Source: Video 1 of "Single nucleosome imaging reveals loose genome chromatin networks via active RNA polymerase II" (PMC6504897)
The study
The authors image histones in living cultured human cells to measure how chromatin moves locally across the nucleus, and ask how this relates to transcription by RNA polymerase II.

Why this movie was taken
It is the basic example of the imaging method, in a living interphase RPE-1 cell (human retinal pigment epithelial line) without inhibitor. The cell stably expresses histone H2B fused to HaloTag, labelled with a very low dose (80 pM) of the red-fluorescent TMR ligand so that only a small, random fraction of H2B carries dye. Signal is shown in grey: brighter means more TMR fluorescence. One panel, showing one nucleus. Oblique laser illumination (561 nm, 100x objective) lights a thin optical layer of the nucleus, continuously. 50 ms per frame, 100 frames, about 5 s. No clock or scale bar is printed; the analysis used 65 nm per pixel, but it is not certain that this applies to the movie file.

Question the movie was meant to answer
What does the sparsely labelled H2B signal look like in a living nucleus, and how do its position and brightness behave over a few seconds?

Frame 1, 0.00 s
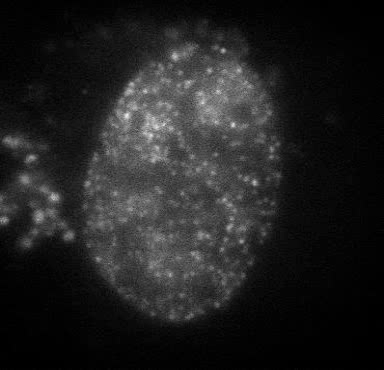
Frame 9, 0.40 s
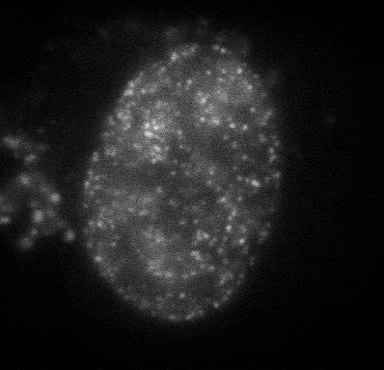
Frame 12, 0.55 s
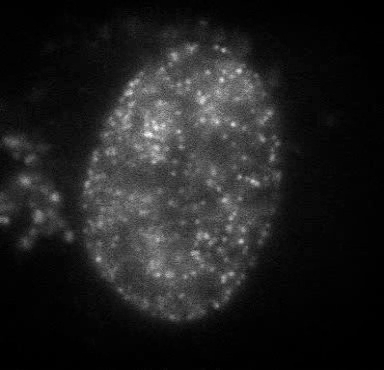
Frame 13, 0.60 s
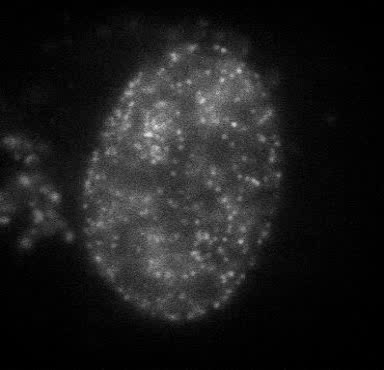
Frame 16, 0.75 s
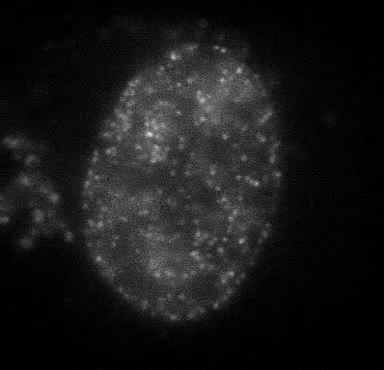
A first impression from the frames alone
Bulk signal decays slowly while many individual dots come and go quickly. Seen and noted: nuclear signal falls by about a third in five seconds, yet many interior dots last only one or two seconds and others appear. Arithmetic on that loss, assuming one exponential process, gives a mean dye life near 12 s. Inference: if apparent dot lifetimes are truly much shorter, most disappearances are not permanent bleaching, and axial chromatin motion or dark states, balanced by gains, would dominate turnover. The haze may instead bleach more slowly because it lies outside the brightest light, which would remove the mismatch.

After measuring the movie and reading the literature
Dots vanish roughly as fast as dye bleaches
In one untreated nucleus the slow fading and the quick loss of dots looked mismatched mainly because the recorded brightness scale rises during the film and faint dots are lost by the detector; corrected, clearly visible dots switch off abruptly with a life of about 4 s, against about 4.5–6 s for the whole nucleus.

No fixed-cell or laser-power film exists, so permanent dye death cannot be proved here, and the agreement of rates described below is clean in one nucleus only.

Each dot is taken to be one dye on one histone. If dots vanished much faster than the nucleus dims, chromatin moving out of the lit layer or dyes resting in a dark state would be needed. That mismatch is visible in Video 1 but largely disappears on measurement.

As displayed, nuclear signal falls to 0.68, an apparent life of 13 s. Yet persistent dots brighten 1.5- to 1.8-fold: 112 of 134 in Video 1 and 97 of 134 in its processed copy, Video 2. Planted dots of constant brightness show almost no rise (1.05) and dot width is steady, so neither the method nor focus explains it. Its cause, display stretching or stronger light, is untested. Corrected, the nucleus fades with a life of 4.5 to 6.0 s and the dot count with 5.9 s.

Short tracks are partly a detection effect: of tracks on planted dots that never bleach, only 55% last one second. All real tracks together are still shorter than planted 5.5 s dots, and dim dots cannot be judged. For bright dots, 54 of 84 track ends are true losses; 44 of those 54 complete within 100 ms, whereas planted half-second fades do so in 5 of 35. The raw life is 5.6 s, but planted dots of known life show that the test reads long, giving about 4.2 s. So dots may go dark up to 1.4 times faster than the nucleus, which slower bleaching of haze could explain. Only 5 of 31 late starts are true arrivals and 3 of 54 lost dots return, although planted arrivals and blinks are recognised in 32 of 40 and 29 of 30. Gains do not balance losses.

Abrupt loss repeats in Videos 3 and 4 (33 of 46; 34 of 38), but equal rates do not. In Video 3 the dot count falls more slowly (17.6 s), 11 of 46 lost dots return and 12 of 76 starts are true arrivals; in Video 4 drops (10.3 s) outpace corrected bulk (15-16 s).

The paper already shows one-step loss of two dots at about 4 and 8 s (Fig. S1B) and a layer about 1 µm deep (Fig. S1D), large beside the 141 nm confinement radius (Fig. 1). It does not plot population lives or bulk decay. Nearest papers by the same group report single-step bleaching of 30 and 25 dots. For Video 1's bright dots, ordinary one-step dye loss at roughly the bulk rate is about 78% likely; what remains new is small.

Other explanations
1) Axial chromatin motion dominates loss: about 0.05 for bright dots in Video 1. Against: 2 of 54 drops slower than 4 frames, 5 of 31 late starts true; layer about 1 µm (Fig. S1D) against confinement radius 141 nm. For: dim dots near the layer edge are untested; Video 3, with larger motion (Rc 164 nm, Fig. 3C), has more true appearances (12 of 76), 5 of 46 slow drops and a slowly falling dot count.
2) Reversible dark states dominate: about 0.07. For: TMR photoswitches with on-times under 1 s in live cells (PMC11301680); new tracks recur at ended sites in 18 of 80 against 4% at offset sites; Video 3 has 11 of 46 recoveries. Against: 3 of 54 in Video 1, where planted 0.75 s blinks are recognised 29 of 30; permanent planted dots also fragment into 1.3-1.6 tracks.
3) Haze or out-of-focus signal bleaches more slowly: likely a minor contributor (about 0.4), able to explain 4.2 s against 5.4-6.0 s; main cause about 0.05. Not separable here.
4) Focus sharpening makes dots brighter, so the gain correction is wrong: about 0.03; dot width changes only 1.96 to 1.93 px.

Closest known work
Nearest: PMC6504897, the source (passages, Figs 1, 3, S1 and supplement opened): same system, one-step bleaching of two dots. What is left as new is only the population rate comparison and the brightness-scale warning for this file. PMC13553310 (passages): same group's H2B-Halo-TMR, single-step bleaching averaged over 30 dots. PMC13060598 (passages): same for H1.2, 25 dots. PMC10954219 (passages): H2B survival used to estimate a 13 s bleaching constant; JF549, 10 ms exposures every 200 ms. PMC5482060 (passages): bleaching from decay of detected particle number. PMC11301680 (passages): TMR photoswitching in E. coli; supports the blinking rival.

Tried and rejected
Raw bulk tau 13.4 s as dye life (brightness scale rises). All-track lives as molecular lives (permanent planted dots also look short-lived). Same-site recurrence as proof of blinking (mostly re-detection in Video 1). Late track starts as true gains (site already at about 0.7 of full brightness). Raw drop tau 5.6 s as the true life (calibration gives about 4.2 s). Frame maxima as proof of rescaling (Video 4 has them without a gain rise; the Video 2 maximum includes its printed frame number). First gain fit failed on empty frames. Frame-by-frame correction increased flicker (CV 0.047 to 0.065), so only the slow trend is used. Edge-centre difference in loss is inconsistent across movies.

